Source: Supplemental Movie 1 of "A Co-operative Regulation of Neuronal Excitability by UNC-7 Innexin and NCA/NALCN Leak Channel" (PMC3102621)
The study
The authors work with the nematode C. elegans and ask whether the innexin UNC-7, a gap junction protein, and the NCA cation leak channel interact in neurons. They compare wild-type animals, mutants lacking one or both kinds of channel, and mutants given back normal or altered UNC-7, using locomotion, drug sensitivity, synapse imaging and electrical recording from muscle.

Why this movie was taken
It is the wild-type reference for a series of locomotion movies of different genotypes. It shows one animal of the Bristol N2 strain, which the authors treat as wild type, with no mutation or transgene. Strains were cultured at 22 °C. It is a single-panel, low-magnification view (320 by 240 pixels, 188 frames) of a worm on a culture plate; no fluorescent marker is described for it and colours do not report anything. The animal's age, the frame interval, total duration and scale are not given, and no clock or scale bar is visible in the two frames supplied.

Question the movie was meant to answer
How does a wild-type animal move on the plate, and what body postures does it take, as a baseline for judging the other genotypes?

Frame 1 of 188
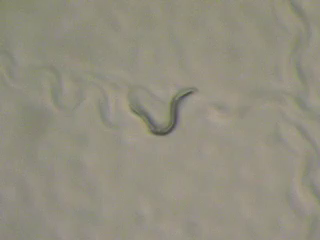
The animal is a wild-type C. elegans crawling on its side, so the dorsoventral bends made by its body-wall muscle lie in the plane of the agar. From other work, premotor interneurons select direction: AVB and PVC promote forward movement through B-type motor neurons, AVA, AVD and AVE backward movement through A-type. These cholinergic motor neurons contract muscle on one side while GABAergic D neurons relax the opposite side, and stretch feedback helps pass each bend along the body. UNC-7 innexin in AVB is needed for its gap junctions with B-type neurons (PMC2694797), and the NCA channel is thought to be a sodium leak that helps set resting potential and sustain locomotion (PMC5638609). With both intact here, the movie sets the baseline of posture and wave propagation for the mutants.

The worm now holds a smooth, deep bend of roughly 130 degrees near mid-body. One end curves the opposite way, while the tapered end beyond the bend is nearly straight. This alternation of dorsal and ventral contraction is expected of a crawling wave, and no kink is visible. Winding grooves in the agar lead up to the tapered end, probably the tail, which suggests that the worm arrived by regular undulation and that its head is the opposite end, facing agar with only fainter tracks. One frame cannot show whether it is advancing, reversing or pausing, and some grooves may be older or left by other worms.

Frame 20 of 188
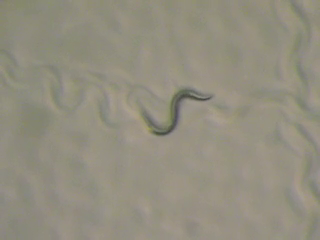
The worm is crawling forward and gathering speed, covering a little over a tenth of its body length. Its leading end, now more confidently the head, first curls toward one side, then extends and begins to turn its tip back the other way by frame 20, adding a new bend at the front. From other work, head motor neurons such as SMD and RMD drive these swings, and B-type motor neurons under AVB drive pass each bend tailward, partly through stretch feedback; that this happens here is inferred.

The deep bend stays almost fixed on the agar while the body slides through it, so relative to the animal it has moved from just behind mid-body toward the tail. The tail draws along the path already taken, leaving its groove empty behind. This low-slip travel fits muscle contraction handed smoothly from segment to segment, pushing against the groove walls, with no stall or kink.

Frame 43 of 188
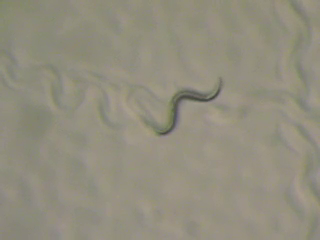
The worm keeps crawling forward and completes the new bend begun at its head, giving the body one more alternating curve. The head curls strongly toward the side opposite the previous anterior bend by about frame 31. It then pushes onward, so this curvature comes to lie behind the head while the tip opens out and, by frame 43, curls slightly again. The small tip movements are probably exploratory head motion superimposed on the slower propulsive swing; from other work, head motor circuits can move the tip partly independently of the body wave.

The two older bends hardly shift on the agar as the body slides through them by roughly a fifth of its length. The deep bend now lies close to the tail, whose former groove is left empty. Ordered head-to-tail handover therefore persists, consistent with sustained B-type motor neuron drive, though no neurons are visible here. The head also bends away from the faint older track ahead, so the worm is not simply following it.

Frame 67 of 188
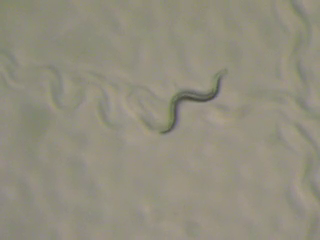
The worm slows to a brief pause and then starts to creep forward again, advancing only about a twentieth to a tenth of its body length, against roughly a fifth over the previous, similar interval. Nearly all of that comes before about frame 52 or after about frame 63; for some ten frames between, the tail barely moves and the body bends hold their places. Most of the action is in the head. It first curls further into the existing anterior bend, straightens by about frames 55–59, then turns its tip the opposite way by frame 67, starting the next half-wave. This alternation probably reflects head motor neurons switching activity from muscle on one side to the other.

The bends behind the head stay deep throughout, so body-wall muscle seems to keep its curvature while travel stops, rather than going slack. From other work, worms lacking NCA channel activity “faint”: they suddenly arrest and the front of the body straightens (PMC5638609). This pause, with an active head and a bent anterior body, looks different and is probably ordinary wild-type variation in forward drive.

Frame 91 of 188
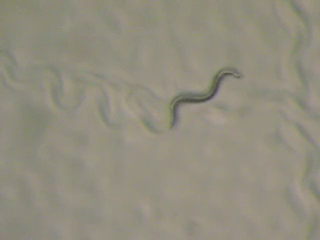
The worm picks up again after its brief pause, with head and tail each advancing about a seventh of a body length. This is more than twice the tail's progress over the previous interval, but below its earlier fastest pace. The tip reversal begun at frame 67 now becomes a full half-wave. The head curves steadily further to that side through frame 87, and its tip hooks over more sharply by frame 91. Sustained contraction of head and neck muscle on the inside of the curve, with relaxation opposite, probably drives this.

At the other end, the tail slides out of the last deep bend and nearly straightens, leaving the empty groove behind. One bend thus enters at the head as an older one leaves at the tail, so the body keeps a similar number of alternating curves. The bend that had lain just behind the neck opens by about a third as it passes toward mid-body, while the one nearer the tail stays tight and almost fixed on the agar. The pause therefore did not break head-to-tail coordination, which fits a transient drop in forward drive better than a failing wave, though neural activity is not measured.

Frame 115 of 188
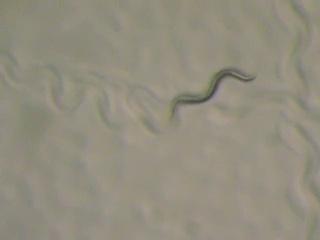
The worm keeps crawling forward, slightly more slowly than over the previous interval, and its head swings faster than its body wave moves. The sharp tip hook of frame 91 opens out by frames 95–99, then the head bends back to the same side through frame 111, and by frame 115 the tip turns the opposite way. The first opening was therefore a brief excursion, probably exploratory. The latest reversal may begin the next half-wave, if the neck follows it.

Meanwhile head and tail each advance by a little over a tenth of a body length, so the curvature the head started becomes a rounded bend behind it, and the straight segment behind the last bend shortens. The two older bends stay nearly fixed on the agar. Body-wall muscle thus seems to keep passing curvature tailward while head muscles switch sides more often, probably reflecting partly separate head and body motor control. From other work, forward circuitry has more than one rhythm generator, and head and tail can oscillate separately when the neck is inhibited (PMC5780042). Coordination remains intact, with no fainting-like halt.

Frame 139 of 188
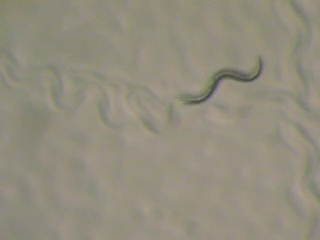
The worm crawls on a little faster, advancing about a seventh of a body length at head and tail, against a little over a tenth before; most of the gain comes near the end of the interval. The tip reversal seen at frame 115 proves to be the start of a half-wave. The head keeps curving to that side without switching back, and the neck follows into the bend by frame 139. Head and neck muscle on the inside of the curve probably stays contracted while the opposite side relaxes.

The tail slides around the last bend and leaves it by about frames 131–135, so one curve is again lost at the rear as another forms in front. The exact tail-tip position is uncertain because it blends with its groove. The bends between hardly shift on the agar, so propulsion remains low-slip. This mild quickening without a halt or reversal supports the view that pace varies here through ordinary changes in forward drive, probably in the AVB/B-type pathway, though the movie cannot identify the neurons responsible.

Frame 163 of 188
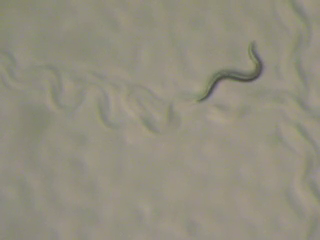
The worm keeps crawling forward, slightly faster than over the previous interval at about a sixth of a body length, and completes a reversal of its head swing. The head first curls further into the existing bend, hooking most tightly at about frame 147. It then straightens as it pushes onward, and by frames 159–163 its tip curves the opposite way. Muscle on the two sides of the head has probably exchanged contraction and relaxation, starting the next half-wave.

The curl does not unwind behind the tip: it remains as a deep, rounded neck bend almost fixed on the agar. Body-wall muscle behind the head has therefore taken over this curvature as the animal slides through it. The tail meanwhile draws out of the rearmost bend and ends nearly straight, so a curve is again lost behind as one begins in front. The deep neck bend also turns the head to a steeper heading, but whether this is steering or an ordinary large swing remains open.

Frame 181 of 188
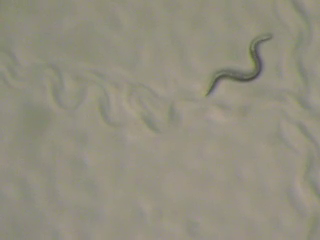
The worm keeps crawling forward, and the tip reversal seen at frame 163 becomes a true half-wave. The head curves steadily to the new side without switching back and hooks most by about frames 175–178. It then extends along its new heading by frame 181, leaving a fresh, rounded bend just behind it. Muscle on the inside of this bend probably stays contracted while inhibition relaxes the opposite side.

The previous neck bend stays nearly fixed on the agar and so comes to lie farther back along the body. The tail advances by a little under a tenth of a body length, and the straight segment behind the rearmost bend shortens. The head seems to gain somewhat more, though its sideways swing makes its progress harder to judge.

The head now points back toward the general direction of travel, so its steep heading at frame 163 looks more like part of a large ordinary swing than a lasting turn. Coordination from head to tail remains intact, without a halt or reversal.

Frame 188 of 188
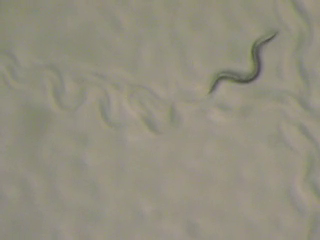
The worm is still crawling forward as the movie ends, and its head begins another swing. The tip, still angled toward the inside of the newest bend at frame 181, straightens over the next few frames and by about frames 185–188 tilts slightly the opposite way. Head muscle on the inside of that bend is probably relaxing as the other side contracts. Whether this becomes a half-wave or stays a brief exploratory movement cannot be known, because the recording stops here.

The tail draws up by only a few hundredths of a body length, in keeping with the short interval, while the bends behind the head persist with little change in depth and barely shift on the agar.

Across the movie, this wild-type animal varied its speed, including one pause of about ten frames, but kept smooth alternating bends that ranged from about 60 to 130 degrees once formed along the body. It showed no reversal or kink, and its front did not straighten and stop as in fainting. That is the baseline for the mutants, although one animal cannot show the full wild-type range or separate the contributions of UNC-7 and NCA.

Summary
C. elegans crawls on its side by passing alternating dorsal and ventral muscle contractions from head to tail. From other work, head motor neurons start bends and B-type motor neurons under AVB drive pass them backward, partly by sensing the bend in front, while D neurons relax the opposite side; the forward circuit also contains more than one rhythm generator (PMC5780042). This animal crawled forward without reversing, moving roughly one body length along its track. It went fastest over frames 20–43, at nearly one hundredth of a body length per frame, and almost stopped for about ten frames around 53–63 while its head kept swinging. It then resumed at roughly two thirds of the fast pace, varying only mildly to the end. New bends formed at the head around frames 17–43, 67–91, 115–139 and 163–181, while older ones were lost at the tail. Bends stayed nearly fixed on the agar as the body slid through them, so the wave gave low-slip propulsion. The head also made brief extra swings, notably between 91 and 115. At the end a new head swing was just beginning. Times are frame numbers only, because the frame interval is unknown.

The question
For this one animal, the movie answers clearly: it moves forward by smooth, coordinated sinusoidal crawling, with two or three alternating curves, no reversal and no kink. Frames 1, 43, 115, 163 and 188 show the posture; frames 43–91 show the pause and recovery. Bend depth was not constant: body bends ranged from about 60 to 130 degrees, shallower at frame 115 than at 1 and 163. The pause differs from fainting, in which the animal arrests and its front straightens (PMC5638609): here the anterior body stayed bent and the head active. The paper's nca(lf) movie shows the contrast, with the front of the body straightening before the animal stops after prodding. As a wild-type baseline the answer is partial. One worm without a time or length scale gives no absolute speed, frequency or normal range, and cannot show what UNC-7 or NCA contributes. It also crawls with no pick in view, whereas a pick is used in the unc-7(e5), nca(lf) and double-mutant movies, so speeds should not be compared directly.

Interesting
1. Travel nearly stopped around frames 53–63, yet the bends stayed deep and the head kept moving, and the wave then resumed in order. Forward drive may set wave speed separately from holding a bend. The pause is fairly certain, its cause is not. Calcium imaging of AVB and B-type neurons with worm tracking could test this.

2. The head made brief swings that did not become body bends (frames 91–99), while others did (115–139). Head and body circuits may be partly separable, with short excursions serving exploration. I am moderately sure of the behaviour. Imaging or silencing SMD and RMD while measuring curvature along the body would test it.

3. Bends toward one side tend to be larger (about 130 degrees at frames 1 and 163, against 70 to 100 for the opposite side), though one bend on that side opened to about 60. The path gradually curves that way, off the line of the older grooves. This could be gradual steering toward a cue, or chance. My confidence is low with so few bends. Measuring bend angles in many worms, with and without a chemical gradient, would distinguish these.

